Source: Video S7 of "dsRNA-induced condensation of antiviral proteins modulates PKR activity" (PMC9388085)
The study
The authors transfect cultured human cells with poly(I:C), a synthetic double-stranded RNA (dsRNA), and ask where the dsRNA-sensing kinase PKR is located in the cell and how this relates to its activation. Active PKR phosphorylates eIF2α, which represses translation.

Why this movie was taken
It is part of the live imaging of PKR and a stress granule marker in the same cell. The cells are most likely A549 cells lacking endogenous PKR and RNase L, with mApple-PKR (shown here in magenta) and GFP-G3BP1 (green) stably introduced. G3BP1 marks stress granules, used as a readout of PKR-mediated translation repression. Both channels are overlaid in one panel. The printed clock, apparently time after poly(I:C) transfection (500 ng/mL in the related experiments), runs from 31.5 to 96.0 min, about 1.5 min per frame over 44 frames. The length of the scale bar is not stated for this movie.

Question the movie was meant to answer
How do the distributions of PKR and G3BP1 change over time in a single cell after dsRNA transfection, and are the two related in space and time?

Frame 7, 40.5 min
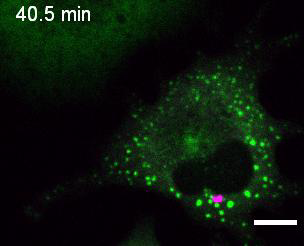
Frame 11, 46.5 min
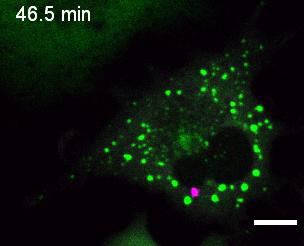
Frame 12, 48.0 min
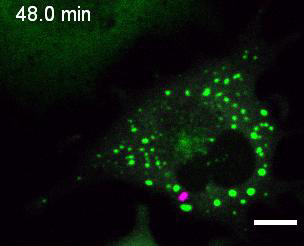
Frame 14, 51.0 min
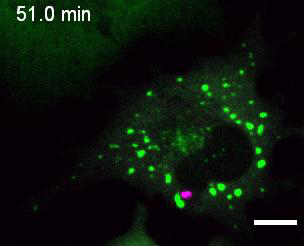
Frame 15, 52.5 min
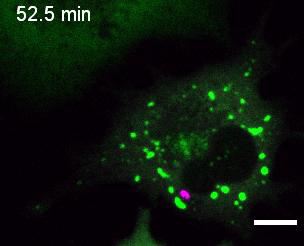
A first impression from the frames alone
The older PKR cluster converges on the perinuclear G3BP1 patch while the nucleus and patch turn the other way. Frames: the kidney-shaped nucleus turns by very roughly 60 degrees over the movie, and the G3BP1 patch turns around it by a similar amount and in the same sense. The older cluster moves around the nucleus in the opposite sense, from below the notch to the far side of the small lobe. Its distance to the patch shrinks fairly steadily, to roughly a third by eye. The newer cluster does not approach the patch. Established: the centrosome is often coupled to the nucleus, and dynein carries aggregates toward it. Inference: the patch may lie at the centrosome, and the aged cluster may be delivered there, perhaps for clearance, while the younger one is not. Counter-movement argues against simple passive rotation, but flow in one cell could still bring them together.

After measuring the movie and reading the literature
PKR cluster and nuclear-side patch drift together
In one cell, the first clump of the RNA sensor PKR ended up about three times closer to a bright patch beside the nucleus, partly by a few early hops of the clump and later mostly because the turning patch came toward it; whether anything delivers the clump there is untested.

The delivery of PKR clusters to the centrosome cannot be tested in this movie: it has no centrosome, microtubule or clearance marker, no perturbation and no depth, and one cell. What can be tested is the geometry, and it is partly as described.

After poly(I:C) reaches the cytosol, PKR gathers into a cluster, stress granules form and dissolve, and a second cluster precedes a second round. Over the movie the nucleus turns 66 degrees counter-clockwise and a juxtanuclear G3BP1 patch 55 degrees with it, while the older cluster goes 74 degrees clockwise. Their separation falls from 64 to 19 px, whichever filter finds the patch. The newer cluster does not approach: 1 of 2.

The approach is not steady. The older cluster moves mainly in five large steps between frames 8 and 17, the first one away. Stress granules within 30 px of it show no approach at that time, so slow bulk flow does not explain the hops. After frame 17 the cluster holds its angle while the patch turns toward it, and the patch supplies about two thirds to three quarters of the remaining approach. In between the gap widens again, from 26 to 36 px.

Chance is neither clearly excluded nor a full account. The mean step is 1.3 standard errors from zero. Of random walks with the same step lengths, 3.2% end as close over the whole track, which counts against pure wandering, but 21% do over the later part, and the pair was chosen by eye.

Only one other movie, sm05, has a measurable patch. There neither of two clusters moves in: the older ends 2 px from where it began, its gap closing from 113 to 97 px because the patch moved, and the younger stays at 56 px. In sm06 a cluster hops inward once and stays, but no discrete patch is visible. Age is confounded with size, position and track length.

The source paper uses the movie for repeated rounds. In the text read and in Figs 2, 4 and 5 it does not plot cluster position relative to nucleus or patch; the SI Appendix was unavailable. The nearest opened result is transport of NLRP3 to the microtubule-organizing centre. I found no such report for PKR foci.

I conclude that this is a real but unsteady convergence in one cell, best explained, at about 55%, by early hops of the cluster and later turning of the patch. The cause of either is untested.

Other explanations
A. Directed, dynein-driven and age-dependent delivery to the centrosome, about 22%. For: net approach to 30%, 3.2% in the random-walk test, early hops not shared by neighbouring granules; sm06's cluster also hops inward and stays. Against: one cluster of one cell; a hop away; a rise from 26 to 36 px in frames 26-33; little own motion after frame 17; the older sm05 cluster does not move in. Age is confounded with size, position and a shorter track (39 min) for the newer cluster. The age dependence rests on n = 1 against 1.
B. Cytoplasmic flow or reshaping carries the cluster, about 13%. Against: stress granules within 30 px of the cluster do not approach the patch: +0.09 +/- 0.42 px/frame (frames 6-16, n = 49) against -1.16; +0.01 +/- 0.57 (10-17, n = 33) against -3.04; -0.03 +/- 0.42 (21-30, n = 52) against -0.86. For: at 31-38 local granules, -0.31 +/- 0.54 (n = 36), cannot be told from the cluster's -0.79, and sectors give -0.33 +/- 0.65 and -1.17 +/- 0.59; at 6-16 the 200-250 deg sector, which the cluster enters at frame 11, gives -0.69 +/- 0.49. The linking accepts only steps below 7 px, so fast co-moving granules would be missed; n counts granule steps, not granules.
C. Focus, or one cluster replaced by another during the large hops, about 10%. For: 90 s sampling, single panel, steps to 27 px. Against: one cluster of similar area, 107-122 px, in each of frames 8-17; jitter is too small. Identity across the hops is likely but not proven.

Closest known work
Nearest opened: PMC5493753 (opened by passages): NLRP3 particles move along microtubules, up to 12.7 um, to the microtubule-organizing centre, with markers and MARK4 perturbation. Same: an innate sensor's assembly ending near a juxtanuclear site. Different: another sensor, other cells, mechanism tested there. What is left as new is only the unmarked, single-cell track of a PKR focus.
PMC9388085 (source, opened): same movie, used for repeated rounds. PMC9086502 (Zappa et al., opened by keyword passages): live PKR clusters after poly(I:C) in H4 cells; the passages returned for centrosome, perinuclear, microtubule, move and nucleus do not describe transport to a juxtanuclear site; not read in full.
Search abstracts only, not opened: PMC9033585 and PMC1896156 (aggresomes at the centrosome), PMC5643739 (dynein and plasmid DNA), PMC13288479 (aggresomes in flavivirus-infected A549 cells). No paper on PKR or dsRNA foci moving to the centrosome in 10 searches.

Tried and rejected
Spearman as proof of steady approach: rejected, autocorrelated; step statistics and a random-walk comparison used instead. The random walk permutes steps in time and ignores that hops come early, and its mask is a simple threshold. First sm05 patch track sat on the edge of its search box; redone with the position overlaid. sm06 patch tracking not attempted: no discrete patch in the green channel. Rigid rotation of the cluster with the nucleus: rejected; in the nuclear frame the patch stays near (-33,-16) to (-40,-10) while the cluster goes from (30,-2) to (-42,-29). My earlier statement that the cluster never leaves once near was wrong: it recedes from 26 to 36 px in frames 26-33.

